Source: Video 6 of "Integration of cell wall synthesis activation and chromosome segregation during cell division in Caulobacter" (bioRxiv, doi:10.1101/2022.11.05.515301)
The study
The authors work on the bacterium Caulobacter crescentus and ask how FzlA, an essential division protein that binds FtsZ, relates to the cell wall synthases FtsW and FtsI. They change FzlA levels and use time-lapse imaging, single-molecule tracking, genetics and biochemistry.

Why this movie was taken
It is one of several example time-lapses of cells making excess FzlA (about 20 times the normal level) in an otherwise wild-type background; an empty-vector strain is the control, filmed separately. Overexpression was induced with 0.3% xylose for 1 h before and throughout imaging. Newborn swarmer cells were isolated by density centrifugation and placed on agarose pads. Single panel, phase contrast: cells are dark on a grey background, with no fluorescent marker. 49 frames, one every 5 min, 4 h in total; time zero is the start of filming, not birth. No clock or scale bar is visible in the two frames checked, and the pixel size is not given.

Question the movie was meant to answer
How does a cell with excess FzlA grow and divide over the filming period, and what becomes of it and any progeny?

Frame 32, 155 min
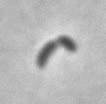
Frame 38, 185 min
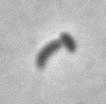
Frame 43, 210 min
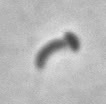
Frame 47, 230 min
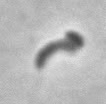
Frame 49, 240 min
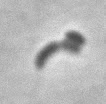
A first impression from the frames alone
Sisters that shrink together have opposite fates: one regrows and divides again, the other stays compact and arrested without lysis. Seen: the longer daughter regains its length by 155 min and constricts again by 225-240 min, while the shorter one shows no lengthening or waist for about 100 minutes. It stays dark, so it has not lost contrast as in lysis. Established: newborn swarmers grow slowly at first, but the founder gained over a tenth in 45 minutes, so a normal lag does not explain a standstill. Inference: the two new poles may have resealed differently, or the smaller, presumably swarmer, half is less able to repair its envelope. The authors already present one-daughter arrest as an outcome. What is open is why this daughter, and whether it is dead or dormant.

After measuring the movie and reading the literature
Both sister cells shrink; only one regrows
In one Caulobacter cell making excess FzlA, both daughters shrank and darkened within the same 5-minute frame near the end of division; the longer one regrew and began to constrict again, while the shorter one stayed small and dark, without visible lysis, for the remaining 100 minutes.

What cannot be tested comes first. These phase-contrast movies carry no dye, membrane or DNA marker, and no successful division with excess FzlA is supplied. So the cause of the event below, and whether the stopped cell is dead, stay open. One further claim I made, that the depth of shrinkage sets each daughter's fate, failed when tested and is withdrawn.

What is seen in Video 6 is one pair of sisters. Between 135 and 140 min both lose area (302 to 284; 226 to 207 pixels) and darken, while summed darkness hardly changes. The longer daughter regains its length by 155 min and its area by about 175-180 min, then grows at its earlier rate in both area and summed darkness. It shows a new waist in frames 46-49, but that division is not finished. The shorter daughter had been growing fast (54 %/h). It shortens to 18-19 pixels and stays dark, with no waist, for about 100 min. Its area and summed darkness drift up (5.7 and 10.3 %/h) as its sister comes to lie against it, so very slow growth is not excluded.

The shared step is present in 3 of 3 excess-FzlA pairs and absent from the one control division. The outcomes differ: both daughters stop in Video 5; in Video 7 one lyses and the other stalls. That stalled sister later gains area while paling, with flat summed darkness, which looks like swelling. Thus 1 of 6 daughters clearly regrows, and it is not the mildest hit (+5.8% early darkening against +4.3%). In Video 6 the two sisters lose about the same share of area. What survives is weaker: in 2 of 2 discordant pairs the daughter that darkens more does worse. The control can darken as much as the mild cases without losing area.

Loss of area and width with nearly constant summed darkness suggests loss of water. Focus is unlikely, though Video 6 has no debris to check it, and tilt may add to the later shortening. I infer a breach near the septum (about 50%). Chromosome damage is a rival, but the paper's own reporter shows no significant rise in this wild-type background (Fig. 9B).

Opposite fates are the authors' result (Video 6 legend, Fig. 6A-B). I found no mention of the joint shrinkage. The nearest paper opened, PMC8055701, describes condensation with arrest and later lysis in antibiotic-treated E. coli. New here is its occurrence in both sisters together at division, in three movies selected as defects.

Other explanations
1. Chromosome damage or a trapped chromosome at division, one sister inheriting it: about 20% as primary cause; could coexist with a breach. For: fzlA overexpression raises the damage reporter in ftsWI* cells. Against: in the wild-type background used here the rise is not significant (p = 0.10 and 0.12, Fig. 9B); it does not by itself predict one-frame volume loss in both sisters. No DNA marker here.
2. A general failure (for example loss of energy or turgor) not located at the septum: about 15%. It would also hit both halves if the cytoplasm is still shared. The movie cannot separate it from a septal breach.
3. Tilt or foreshortening: under 10% as the main cause. For: the short daughter pivots and keeps shortening after frame 33. Against: both sisters step together, width falls, and the Video 5 pair steps without pivoting. No z-stack, so not excluded as a contribution.
4. Focus shift: about 5%. Edge gradient before and after agrees within the scatter in Videos 5 and 6 (long 0.234 to 0.225, short 0.221 to 0.217) but rises slightly in the Video 7 short daughter (0.267 to 0.278, sd 0.005 and 0.002). Video 7 debris does not step (35, 34, 33, 34, frames 21-24) but fades slowly later. The Video 5 edge neighbour keeps expanding and becomes slightly paler, not darker. Video 6 has no debris or neighbour to test.
5. Pad-wide osmotic change: under 5% in Video 5 (1 of 1 neighbour unaffected); not testable in Video 6.
6. Normal swarmer lag: under 5%; it does not predict shrinkage and the Video 1 small daughter does not pause (1 of 1).
7. The smaller daughter is simply weaker: possible, 2 of 2 discordant pairs, far too few.

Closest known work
Nearest: PMC8055701 (opened, passages). Antibiotic-treated E. coli condense after membrane damage; phase-dark regions darken, elongation stops at condensation, about 90% later lyse, and condensed cells do not recover on washout. Same: darkening, growth arrest, sometimes later lysis (Video 7 short daughter). Different: drugs and E. coli, phase-light gaps not seen here, no division timing or sister comparison. What is left as new: the simultaneous step in both sisters at the end of constriction (3 of 3 pairs), and one regrowing daughter (1 of 6).
PMC4211646 (opened, passages): Caulobacter on a DNA-damaging drug; roughly 5% of wild-type cells arrest growth after division. Same arrest; no shrinkage in the passages read.
PMC13423804 (opened, passages): E. coli without PBP1b lyses at the division site under osmotic shock. Same weak spot; imposed shock, lysis scored.
PMC5638614 (opened, passages): E. coli recB; one daughter loses terminus DNA at division and generally stops dividing while the sister continues. Same asymmetry, different cause.
PMC3869158 (opened, passages): E. coli that leak GFP after hypo-osmotic shock can stay phase dark. Different trigger.
PMC11474046 (abstract opening only): Caulobacter sisters can differ in normal growth rate.

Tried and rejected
- Withdrawn: 'size of step sorts with fate in 6 of 6'. It used unequal windows and counted the Video 7 long daughter as growing. With equal windows and four thresholds and summed darkness it fails.
- Replaced: geodesic lengths, which jump with the split, by midline length and width.
- Not used: automatic split in Video 6 frames 46-49, Video 7 frame 49 and Video 1 after frame 42.
- Corrected: 'edge sharpness unchanged' holds for Videos 5 and 6, with a small rise in the Video 7 short daughter.
- Could not be read: stalked or swarmer identity, dead or dormant.
- Ten searches were made; those aimed at sudden shrinkage at division or sibling death returned no match by title and opening. Videos 2-4 (single-molecule) were not opened.

